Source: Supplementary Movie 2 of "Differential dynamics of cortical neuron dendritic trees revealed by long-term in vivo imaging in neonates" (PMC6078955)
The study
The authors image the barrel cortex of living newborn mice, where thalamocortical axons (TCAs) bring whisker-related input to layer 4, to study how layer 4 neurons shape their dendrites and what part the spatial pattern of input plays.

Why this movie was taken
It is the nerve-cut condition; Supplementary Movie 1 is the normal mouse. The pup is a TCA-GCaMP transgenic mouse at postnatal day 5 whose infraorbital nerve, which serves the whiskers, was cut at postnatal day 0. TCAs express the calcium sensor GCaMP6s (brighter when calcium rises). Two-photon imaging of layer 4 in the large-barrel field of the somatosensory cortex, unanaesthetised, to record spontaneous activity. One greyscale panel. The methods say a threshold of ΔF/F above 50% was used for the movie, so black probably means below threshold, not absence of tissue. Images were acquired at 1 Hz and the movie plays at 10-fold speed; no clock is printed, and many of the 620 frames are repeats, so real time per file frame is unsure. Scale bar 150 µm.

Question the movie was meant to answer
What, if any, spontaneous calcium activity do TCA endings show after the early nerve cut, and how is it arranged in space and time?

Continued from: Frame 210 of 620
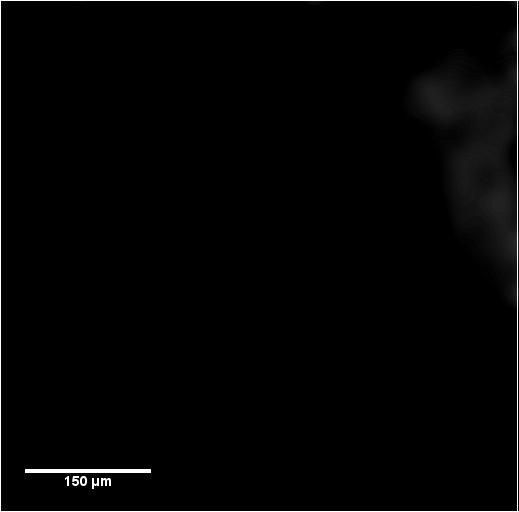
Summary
Thalamocortical axons carry whisker signals from thalamus to layer 4. Here the whisker nerve was cut at birth, yet five days later the endings still fired spontaneously throughout the movie. Times are file frames, because real time is uncertain; sampled images are probably one or two seconds apart.

A compact weak burst came first (27), then a strong one (49), and intermittent bursts continued to the end. About 110 of 300 sampled images show activity, in some 53 episodes separated by dark images. Most bursts involved groups hundreds of micrometres across (69, 85, 125, 167, 195, 207), mixed with small weak groups (81, 149, 165). More than half the field was active together in 20 images, and nearly all of it at 213, 363 and 513. Groups overlapped but changed outline and strongest responders. Many ended in place within one or two images (129, 135, 197, 209), as calcium presumably cleared. The drive arose centrally to the cut; other work, where severing this nerve spares cortical patchwork activity but whisker-pad anaesthesia blocks it, points to the trigeminal ganglion (PMC11140076), but brainstem or thalamus remain possible. Layer 4 neurons would thus receive plenty of input but little stable barrel-specific contrast.

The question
The endings do show spontaneous activity after the early nerve cut, and the movie answers this clearly. In time, it is intermittent and irregular, with many endings rising together.

In space, it is broad, with shifting, overlapping boundaries. Movie 1 gives the contrast: in the normal mouse the active patches repeatedly fill the same sharply bounded, barrel-sized territories, with a median patch area of about 14,000 µm² against 36,000 µm² here, and no image has half the field active. Endings 200–250 µm apart are well correlated here (about 0.6) but hardly at all in the normal mouse (about 0.16), and correlation here falls smoothly with distance instead of stopping at barrel borders. The early cut therefore goes with loss of the patchwork pattern, not loss of activity.

The limits are that this is one pup of each kind, the 50% cutoff hides weak firing, the field edges cut off many groups, and waves are neither shown nor excluded.

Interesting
First, endings change partners: those at the side margin fired alone or with few neighbours at 123 and 173, with a broad group at 133 and 171, and were largely left out at 195. Thalamic inputs may be recruited in varying combinations, or axon arbors may be broad and intermingled. I am fairly confident of the changing outlines, not the cause. Pairwise correlations in raw, motion-corrected data plus sparse single-axon labelling would test this.

Second, activity sometimes passes to new territory with no dark image between: from the lower band to the upper field (67 to 69), from small groups to the whole width (131 to 133), and from the far margin through the upper and lower field to the opposite lower side (229 to 239). This could be spread or overlapping bursts; my confidence is low, since sampling is coarse and movement could contribute. Faster imaging, with trigeminal ganglion, brainstem or thalamus silenced in turn, could distinguish them and locate the source.

Third, not every boundary is fluid: a group in the far lower corner (63, 121, 131, 171) and one at the side margin recur in the same places, and correlation falls somewhat faster around them. They might be remnants of barrel order, or borders with a neighbouring body representation whose nerve was spared. Confidence is low because both are cut off by the field edge. Staining the imaged area for thalamocortical clusters afterwards, with a wider field, would test it.

